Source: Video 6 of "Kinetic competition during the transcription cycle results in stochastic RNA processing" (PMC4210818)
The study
The authors label two parts of the RNA from a human β-globin reporter gene, stably integrated in U2-OS osteosarcoma cells, and film transcription and splicing in living cells at the level of single RNAs.

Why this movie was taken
It is the drug-treated counterpart of a movie of an untreated cell. Cells were treated with the splicing inhibitor spliceostatin A (48 nM, from 0.5 to 20 h before imaging). PP7 loops in the second, last intron are bound by PP7 coat protein-mCherry (red); MS2 loops in the 3′ untranslated region are bound by MS2 coat protein-GFP (green, called the exon signal). Unbound coat proteins also fluoresce. The reporter is induced with doxycycline. Three panels show the same field: left, intron; centre, exon; right, merge. High-power confocal laser scanning; 50 frames. The methods give 3.26 s per frame for the confocal movies, but no clock is printed. No scale bar is visible.

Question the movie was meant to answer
Under the splicing inhibitor, how do the intron and exon signals appear in the nucleus, where are they relative to each other, and how do they change over time?

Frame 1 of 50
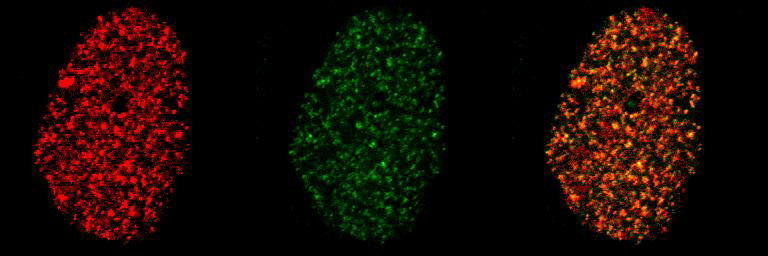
This U2-OS nucleus transcribes a β-globin reporter whose RNA carries two tags: PP7 loops in the last intron and MS2 loops in the 3′ untranslated region. Normally RNA polymerase II makes the intron tag first and the exon tag later. The spliceosome then cuts out the intron, which is usually degraded quickly, and the mRNA leaves with only its MS2 tag. An intron signal away from the gene therefore suggests that RNA was released unspliced. Spliceostatin A binds SF3b in the U2 snRNP and locks it open, so the branch site is not stably selected (PMC8302644). The movie thus probes what becomes of RNA that cannot be spliced.

The nucleus already looks loaded with unspliced transcripts: PP7-mCherry puncta fill the nucleoplasm, and about 60% of the brightest coincide with a bright MS2-GFP punctum, against about 14% expected by chance at this crowding. Intron and 3′ end therefore probably remain on one molecule in many of them. One larger, brighter intron focus near the nuclear edge, with some exon signal, is probably the transcription site, though a cluster of retained RNA could look similar. Dual-tagged puncta avoid a small pocket, which instead holds a dim, compact MS2 body without PP7. The cytoplasm is almost dark, but its dim signal may simply fall below the display range. One frame cannot show whether these RNAs move.

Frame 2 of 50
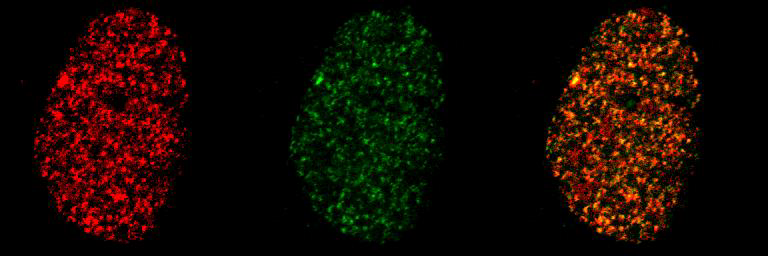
The unspliced RNAs appear to be mobile rather than locked in place. In one frame interval, about 3 s by the methods, the fine pattern of PP7 and MS2 puncta has been almost completely replaced across the nucleoplasm, while the nuclear outline and the dark pocket have hardly moved. Diffusing pre-mRNPs, which also slip in and out of the thin confocal section, would do this. Puncta this crowded cannot be matched one to one, but detection noise alone would not change both tags together: within the frame PP7 and MS2 still follow each other closely. That is what intron and 3′ end travelling on one molecule would produce.

The large focus at the nuclear edge persists amid this turnover, as expected of RNA tethered to a chromatin-bound gene, which strengthens its reading as the transcription site. Its MS2 signal is now much brighter and coincides with the intron signal. Polymerases may have reached the 3′ end, but the nucleus as a whole has dimmed by about 7% in both tags, so a small focal shift is a real alternative, and one step does not show a transcription burst.

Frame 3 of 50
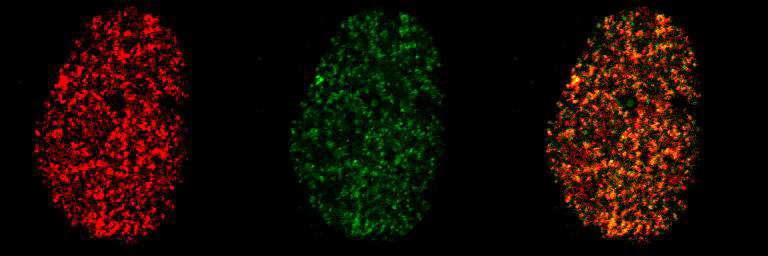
The unspliced RNAs keep exploring the nucleoplasm: a cluster of PP7-tagged puncta in the lower half of the nucleus has dispersed within one interval, while others have gathered near the lower pole, where MS2 signal is also dense. Such short-lived groupings look more like chance crowding of diffusing pre-mRNPs, or their passage through the optical section, than stable storage bodies. If the drug drives RNA into lasting speckle-like stores, these three frames do not yet show it.

By contrast, the focus at the nuclear edge stays in place with both tags, its MS2 signal slightly dimmer but still the brightest in the nucleus. Intron and 3′ end thus remain together there, as expected if transcripts are completed without splicing; this small dimming says nothing about release.

The dark pocket still excludes PP7 signal while its MS2-GFP body stays in place, unlike the puncta around it. A body that holds one tag and does not move is probably coat protein rather than reporter RNA.

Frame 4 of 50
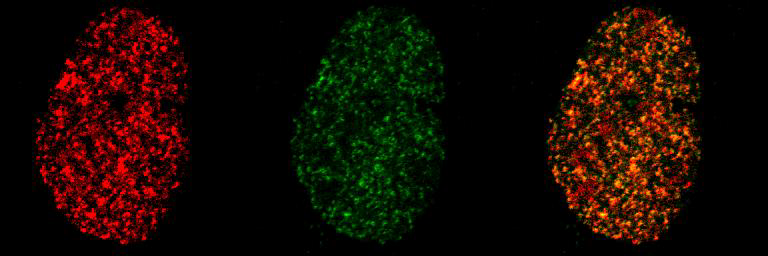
The lower-pole gathering of tagged RNA has already broken up, and new dual-tagged puncta stand out nearer the middle of the lower nucleus. This supports the idea that these groupings are brief encounters among mobile pre-mRNPs, or passages through the optical section, rather than storage bodies. PP7 and MS2 still coincide in many of the brightest puncta, as expected if the uncut intron travels with the 3′ end.

The focus at the nuclear edge keeps a large PP7 signal, but its MS2 signal has faded further and is now matched by one or two puncta elsewhere. Finished transcripts may have left while newer ones carry only the intron tag. However, the nucleus has regained the brightness it lost two frames ago as the focus faded, so a returning focal plane could do the same, and the focus remains only the probable gene.

A patch in the lower left nucleus shows hazy PP7 signal with little MS2, much as in the previous frame. Free PP7 coat protein is one possible source, so the patch is not evidence of excised intron.

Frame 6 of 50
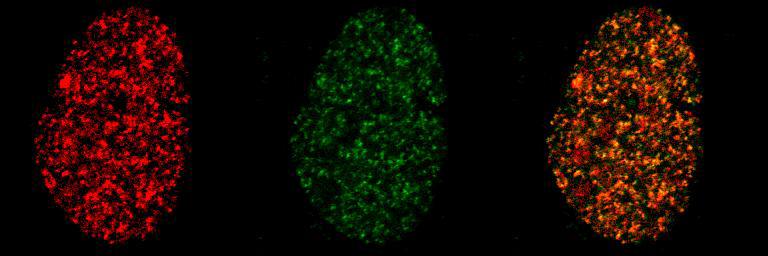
The unspliced RNAs keep circulating through the nucleoplasm, with no net build-up or loss over these two intervals. Dual-tagged puncta regroup between frames, and none of the brightest groupings from the lower nucleus persists.

Against that turnover, the hazy PP7 patches in the lower left nucleus have stayed in place, with few bright puncta of either tag. A fixed compartment that mobile pre-mRNPs largely avoid would look like this. It is perhaps a nucleolus holding free PP7 coat protein, so the small dark pocket I called the probable nucleolus may be some other structure.

The focus at the nuclear edge first looked frayed among neighbouring puncta and is now compact again, with intense PP7 signal and only modest MS2 signal. Its fixed position still suits an anchored gene, while the fraying probably reflects RNAs passing nearby. Since its MS2 signal flickers this much, the earlier dimming is not good evidence of transcript release.

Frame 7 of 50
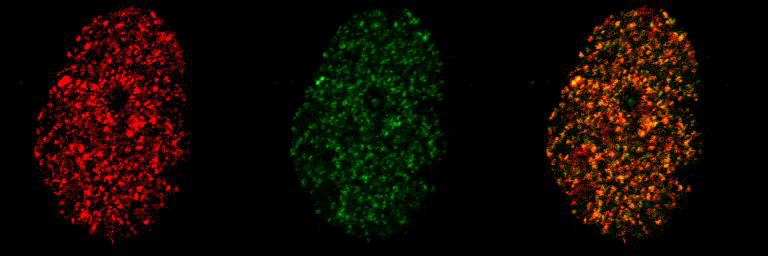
The unspliced RNAs remain abundant and mobile: dual-tagged puncta have regrouped again, with a new cluster just below the dark pocket. The nucleus as a whole has dimmed, by about 14% for PP7 and 10% for MS2, in a single interval. A loss of both tags this fast is more likely a change of optical plane than RNA decay or export.

The focus at the nuclear edge regains strong MS2 signal, now the brightest in the nucleus and overlapping its large PP7 signal. Intron and 3′ end are therefore together there again, as expected at a gene whose transcripts reach the 3′ end with the intron still in place. The brightening coincides with the dimming of the rest of the nucleus, just as in frame 2, so the plane moving toward the gene could explain it without new synthesis.

The pocket again excludes PP7 puncta while holding its MS2-GFP body. The hazy PP7 patches in the lower left nucleus stay in place and remain poor in MS2, so they behave as fixed compartments that the pre-mRNPs largely avoid. They are better nucleolus candidates than the pocket, since nucleoli in the untreated companion cell also collect PP7 coat protein.

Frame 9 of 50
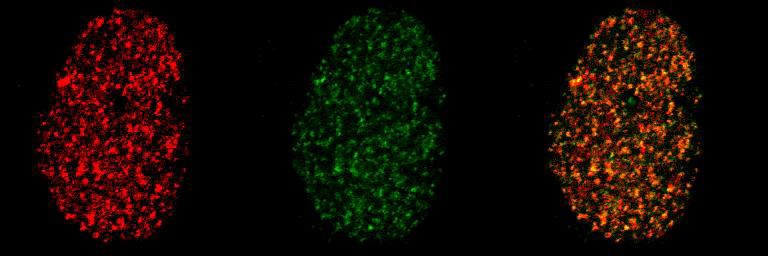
The unspliced RNAs keep mixing through the nucleoplasm: the dual-tagged cluster below the dark pocket was gone within one interval, and by now puncta of both tags are spread fairly evenly. Its rapid loss again fits chance crowding of mobile pre-mRNPs, with no sign of a lasting store. MS2 has returned to its earlier level across the nucleus, whereas PP7 has recovered only slightly from its drop.

The focus at the nuclear edge keeps its large PP7 signal throughout. Its MS2 signal stayed strong for one more frame, in an elongated shape shared by both tags, and has now dimmed while still overlapping the intron signal. Intron and 3′ end thus remain together at the probable gene. The fade accompanies the recovery of the rest of the nucleus, so it follows the optical plane at least as well as it would follow release.

The hazy PP7 patches in the lower left nucleus remain in their old positions with little MS2, although passing puncta blur their borders. This favours fixed compartments.

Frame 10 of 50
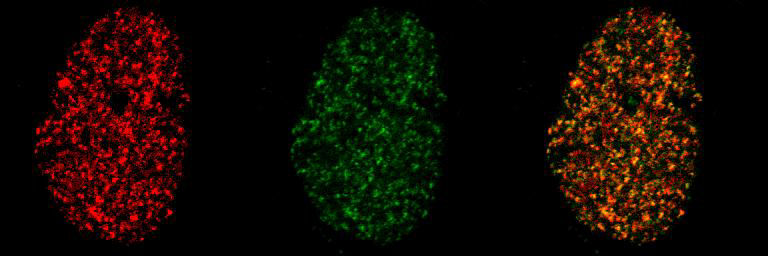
The unspliced RNAs keep moving through the nucleoplasm without clear gain or loss. PP7 and MS2 puncta have regrouped again within one interval, with a new dual-tagged group just below the dark pocket, where the earlier one dispersed quickly. Many bright puncta still carry both tags, as expected if intron and 3′ end share a molecule.

The pocket looks somewhat wider and sharper-edged, and pre-mRNPs still stay out of it. Its MS2-GFP body is unchanged, so the widening probably reflects where nearby puncta happen to lie rather than growth of the structure. A second gap, low in both tags, shows near the left nuclear border; it may be dense chromatin or simply chance sparseness.

The focus at the nuclear edge has gone from elongated to compact, keeping its large PP7 signal and an overlapping MS2 signal that still equals the brightest in the nucleus. RNA with both tags therefore remains anchored at the probable gene, and a shape change this small does not show release.

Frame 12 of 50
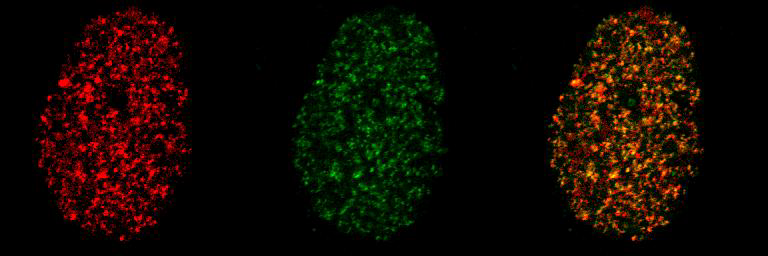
The unspliced RNAs are still mobile and abundant. The dual-tagged group below the dark pocket dispersed within one interval, and new groups have formed in the lower nucleus and between the pocket and the edge focus.

That focus briefly spread inward with strong PP7 and MS2 signal, then became compact again with weaker MS2. The group now lying a little deeper in the nucleus could be pre-mRNA leaving the probable gene, but without a continuous track, passing RNAs explain it equally well.

The left-border gap I described as low in both tags was not empty: it showed hazy PP7 signal, and puncta now encroach on it. Similar PP7 haze with little MS2 recurs at nearly the same places along the left side and at the upper pole, which again favours fixed compartments, perhaps nucleoli holding free coat protein. In the pocket, by contrast, the MS2-GFP haze forms a small round body within a clear rim, so its identity as a nucleolus remains uncertain.

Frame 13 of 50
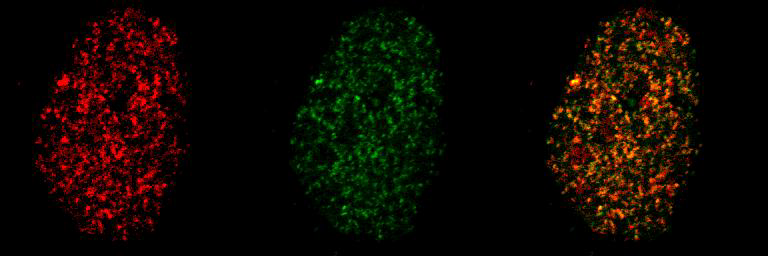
The probable gene again holds intron and 3′ end together: within one interval, MS2 signal at the edge focus has risen by about half to become the brightest in the nucleus, over a PP7 signal that stayed large. That rise is probably too fast to be synthesis alone. Polymerase II in human cells typically elongates at 2–6 kilobases per minute (PMC4072947), and MS2 arrays are often over a kilobase long, so one array would take tens of seconds at typical speeds.

The timing also points elsewhere. MS2 flared at the gene in frames 2, 7–8 and now 13, some 18 s apart, and each time the rest of the nucleus dimmed; here both tags fall by about 12–13% and the nucleus shifts slightly. A regular wobble of the sample, bringing the gene into the optical section as much of the nucleus leaves it, explains both changes better than bursts of transcription.

Elsewhere the unspliced RNAs have regrouped. Dual-tagged puncta still lie just inside the focus, but cannot be traced back to it. The PP7 haze with little MS2 persists in the left of the nucleus, further favouring a fixed compartment there.

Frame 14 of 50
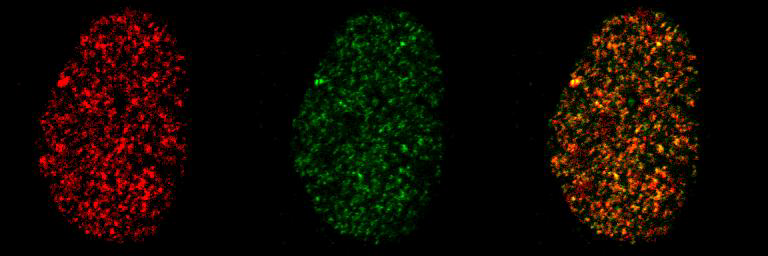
The unspliced RNAs have redistributed again, and the nucleus has regained the brightness it lost in the previous frame in both tags, as a returning optical plane would produce. PP7 puncta are now denser in the lower nucleus, and many of the brightest, there and near the upper pole, also carry MS2 signal. That is what mobile pre-mRNPs with intron and 3′ end on one molecule would produce, though one interval cannot separate a true shift from RNAs crossing the optical section.

The probable gene keeps its compact, large PP7 signal, and its MS2 signal stays the brightest, though somewhat weaker than at the jump. Lasting into a second frame makes a brief passing RNA a little less likely, but not a focal change.

The dark pocket has narrowed as PP7 puncta border it more closely, while its small MS2-GFP body remains, so a changed optical plane is likelier than RNA invading it. Puncta lie over parts of the left-side PP7 haze, but the patches are still rich in PP7 relative to MS2, as a fixed compartment crossed by passing RNA would be.

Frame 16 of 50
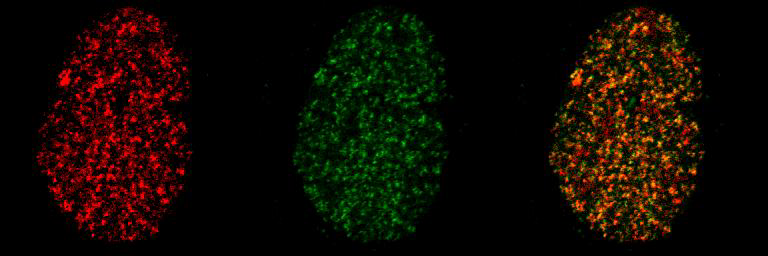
The MS2-GFP brightening at the probable gene was short-lived: it weakened within one interval and has now reached the level of ordinary puncta, while the PP7 signal stays large, first spreading slightly and then elongating along the nuclear edge. Release of finished transcripts could do this. However, MS2 across the whole nucleus has meanwhile climbed back to its highest level so far, so the wobble of the optical plane explains the fade at least as well. Some overlap remains, so intron and 3′ end are still found together there.

The unspliced RNAs keep mixing. A dual-tagged chain formed near the nuclear centre and was gone one interval later, again too brief for a storage body.

Pre-mRNPs also stay out of a notch at the nuclear border opposite the gene, now more distinct. It is low in both tags, perhaps a fold of the envelope. PP7 haze with little MS2 holds its place to the left of and below the pocket across these frames, which supports a fixed compartment there.

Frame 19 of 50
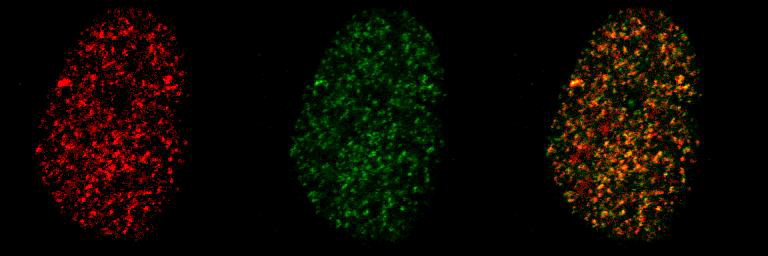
The probable gene still anchors RNA while its detectable load fluctuates. PP7 signal at the edge focus shrank to a narrow streak along the nuclear border, then became large and compact again. MS2 signal brightened when the PP7 was narrow, weakened one frame later and has now flared again, overlapping the PP7 strongly. The tags therefore do not rise and fall in step. The latest flare again comes as the rest of the nucleus dims, about 18 s after the last one, so a recurring shift of the optical section suits it better than a cycle of release and new synthesis.

Around it, unspliced RNAs keep redistributing. A PP7-rich group at the lower pole appeared and was gone one interval later, and a dual-tagged group now lies near the border opposite the gene. PP7 across the nucleus is now about 40% below its starting level, while MS2 changes only with the wobble. mCherry bleaching would do this without any loss of intron.

The small MS2-GFP body in the pocket persisted throughout without matching PP7 signal. Such a fixed body is unlikely to be freely diffusing pre-mRNA; MS2 coat protein held in some nuclear body is more plausible.

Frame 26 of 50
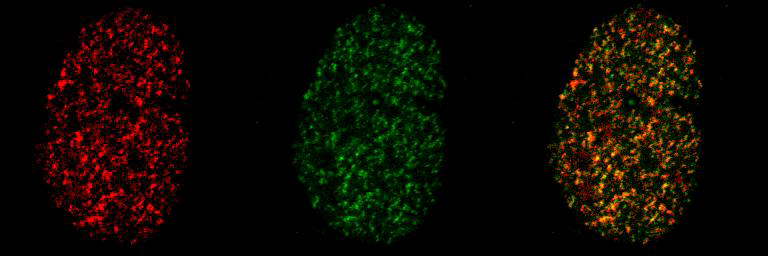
The probable gene keeps RNA tethered over these roughly 23 s, but its visible load still fluctuates. The PP7 focus at the nuclear edge shrank and grew compact again as MS2 signal flared over it for two frames. One interval later it had lost most of that MS2 signal and its PP7 had become ragged. This flare, like those before it, came about 18 s after the last and while the rest of the nucleus was dimmer, so a recurring shift of the optical section remains the leading cause. Between flares, however, MS2 at the gene is now weaker than early in the movie, although MS2 in the nucleus as a whole is unchanged. Fewer finished transcripts at the gene, or a slow focal drift, could explain that.

Unspliced RNAs remain abundant and keep regrouping. A bright dual-tagged spot above the pocket, on the side away from the gene, stood out during the flare and had weakened one interval later. A group at the lower pole has lasted two successive frames, still too brief to call a store. The MS2 body in the pocket stayed in place, varying in sharpness and again without PP7, unlike a diffusing pre-mRNA.

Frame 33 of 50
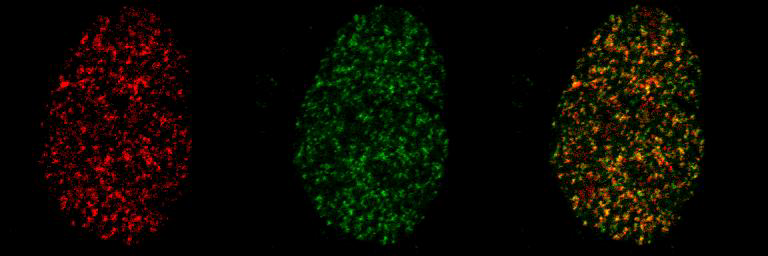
The probable gene keeps its RNA tethered for another roughly 23 s while the surrounding transcripts keep exchanging. Its PP7 focus lengthened, then became compact and bright, and now sends a short extension inward. MS2 signal over it was weak for three frames, then brightened for about four, peaking one frame ago, and is now fading. This brightening is longer and less sharply tied to nuclear dimming than earlier flares, so newly completed transcripts may contribute. The extension could be RNA leaving or merely a neighbour, so release is still not shown.

The lower-pole group outlasted any other, remaining recognisable for about 10 s while its puncta rearranged, and then dispersed. That is slow crowding rather than a lasting store. PP7 across the nucleus has by now fallen to about half its starting level with MS2 steady, which bleaching of mCherry would produce.

PP7 haze with little MS2 stays in place in the lower left and at the upper pole, favouring fixed compartments. The pocket's MS2 body is now barely visible. Faint MS2-only specks recur in the cytoplasm beside the gene; a few spliced mRNAs or background could explain them.

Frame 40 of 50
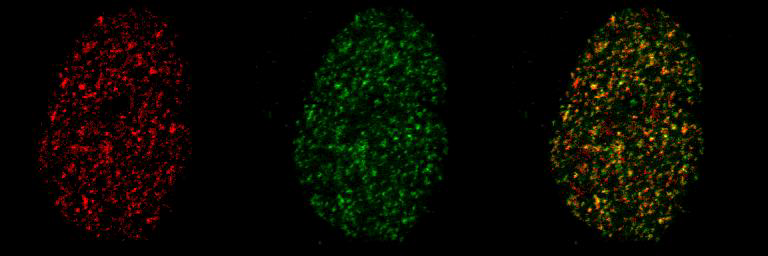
The RNA visible at the probable gene has dropped to one of its lowest levels so far. Its PP7 focus grew large and elongated, became compact, then frayed to a streak along the nuclear edge and now no longer exceeds nearby puncta. MS2 signal flared over it for two frames, again while the rest of the nucleus dimmed, and then sank to the level of ordinary puncta. The pocket and border notch are both distinct again, so a shifted optical section could hide part of the focus, but fewer nascent transcripts are also possible. A bright dual-tagged punctum lies just inside it, without a track linking the two. The inward extension seen earlier was gone one interval later, giving no support for release.

Unspliced RNAs still fill the nucleoplasm and regroup every interval, with no lasting store. As many of the brightest PP7 puncta pair with MS2 as at the start, about 60%, although PP7 has dimmed more than twofold. Fading of the label, not removal of the intron, fits that best. The pocket's MS2 body is clear again without PP7, so its near-disappearance was not a loss. The lower-left and upper-pole PP7 haze recurred through these frames, further favouring fixed compartments. The cytoplasm remains nearly dark, which may partly reflect the display range.

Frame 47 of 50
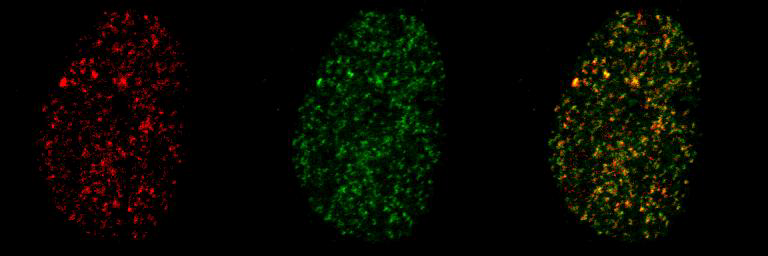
The probable gene still holds unspliced RNA, so its low point in the last note was not lasting depletion. Large PP7 and bright MS2 signals were back over the focus within one interval, probably too fast for new synthesis alone, and again while the rest of the nucleus dimmed. MS2 rose briefly once more, the focus shrank to a small spot, and now, about 20 s after the first return, it is compact and bright in both tags in another dim phase of the nucleus. A recurring shift of the optical section therefore explains that dip better than fewer nascent transcripts.

Two bright dual-tagged groups now lie deeper in the nucleus, one near the gene and one beside the pocket. They suggest intron and 3′ end on the same molecules, but both stood out only in this last interval, so neither can be traced to the gene or called a store.

Elsewhere pre-mRNPs keep regrouping. PP7 in the nucleus is down to about a third of its starting level while MS2 is almost unchanged. PP7-mCherry fades to less than half over the same number of frames in the untreated companion cell too, so bleaching explains most of the loss. The lower-left PP7 haze is faint but in place, and the cytoplasm stays almost dark.

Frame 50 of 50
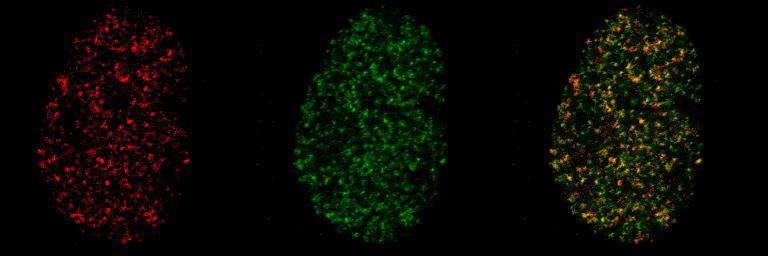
The probable gene still holds RNA as the movie ends, but its visible load has fallen again. Its compact PP7 focus stretched along the nuclear edge, thinned and is now ragged, while its MS2 signal dropped to the level of ordinary puncta as the rest of the nucleus brightened. This is the opposite phase of the same wobble, so a shifting optical section remains likelier than transcript release.

The dual-tagged group near the gene vanished within one interval and the one beside the pocket within two, so neither was a lasting store. PP7 puncta look slightly fuller in this last frame, but both tags gained together, and PP7 is still only about a third as bright as at the start.

Over the whole movie, intron and 3′ end signals stay abundant throughout the nucleoplasm and regroup every few seconds. The proportion of bright PP7 puncta paired with MS2, about 60%, is the same at the end as at the beginning, so the intron stayed attached while its label bleached. Released but unspliced, mobile pre-mRNA explains this best, though crowding prevents tracking of single molecules, and the drug's effect can be judged only against the untreated cell.

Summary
RNA polymerase II transcribes the reporter's intron tag (PP7) before its exon tag (MS2). Splicing would normally separate them, but spliceostatin A blocks SF3b, so intron and 3′ end can stay on one molecule. From the start the nucleoplasm is crowded with puncta of both tags. About 60% of the brightest PP7 puncta coincide with a bright MS2 punctum, against about 14% expected by chance, and this hardly changes to the end. The pattern is almost completely replaced every interval (about 3 s by the methods). The longest-lived cluster, at the lower pole, lasted about 10 s. Mobile pre-mRNPs in a thin optical section would do this. In other work, splicing inhibitors gather polyadenylated RNA and β-globin pre-mRNA in enlarged speckles (PMC4010461); no such store appears here.

One PP7 focus at the nuclear edge, probably the gene, recurs in place for about 160 s. Its MS2 signal flares roughly every 18 s (for example frames 2, 7, 13, 19, 25, 35, 41 and 47). At these times the rest of the nucleus dims by about 10% and shifts slightly. A periodic wobble of the sample or focus explains most flares better than transcription bursts.

PP7 falls to about a third of its initial level while MS2 is unchanged. PP7 also falls to 43% in the untreated companion cell, so mCherry bleaching explains most of it.

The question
Intron and exon signals both appear as abundant puncta throughout the nucleoplasm, largely overlapping, as well as at the probable gene (frames 1, 6, 13, 26 and 50). Intron signal away from the gene and coincident with exon signal suggests RNA released unspliced. In the untreated companion cell the exon puncta lack matching intron signal except at the gene and rare particles, so the contrast points to the drug, though it rests on one cell of each kind. Over time, puncta regroup quickly, the focus stays in place but fluctuates, and PP7 dims without losing its pairing with MS2.

The movie does not resolve individual release events. The dark cytoplasm does not by itself show nuclear retention: the untreated cell's cytoplasm looks just as dark in this imaging, and spliceostatin A lets some pre-mRNA leak out in other work (PMC4010461).

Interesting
1. A small, round MS2 body without PP7 sits in the dark pocket (clear in frames 13 and 26). It stays fixed, so it is no freely diffusing pre-mRNA. It is unlike the PP7-filled compartments, so probably not an ordinary nucleolus; its identity is unknown. Test with nuclear-body markers, and in cells expressing coat protein without reporter.

2. PP7 haze with little MS2 stays at fixed places in the lower left, below the pocket and at the upper pole through almost the whole movie (frames 6, 13, 26). These are probably nucleoli that pre-mRNPs avoid and that hold free PP7 coat protein. Nucleoli in the untreated cell hold both coat proteins; MS2 coat protein may be missing here because abundant RNA binds it, which is a guess. Confidence is fairly high for fixed compartments, moderate for nucleoli. Test with fibrillarin labelling, intron FISH and a reporter-free control.

3. Between flares, MS2 at the probable gene weakens after about frame 15 (about 46 s), although nuclear MS2 does not. Fewer finished transcripts at the gene or slow focal drift could explain it. Confidence is low. Fast 3D tracking with an independent DNA-locus label would separate motion from release; a polymerase inhibitor would test dependence on transcription.

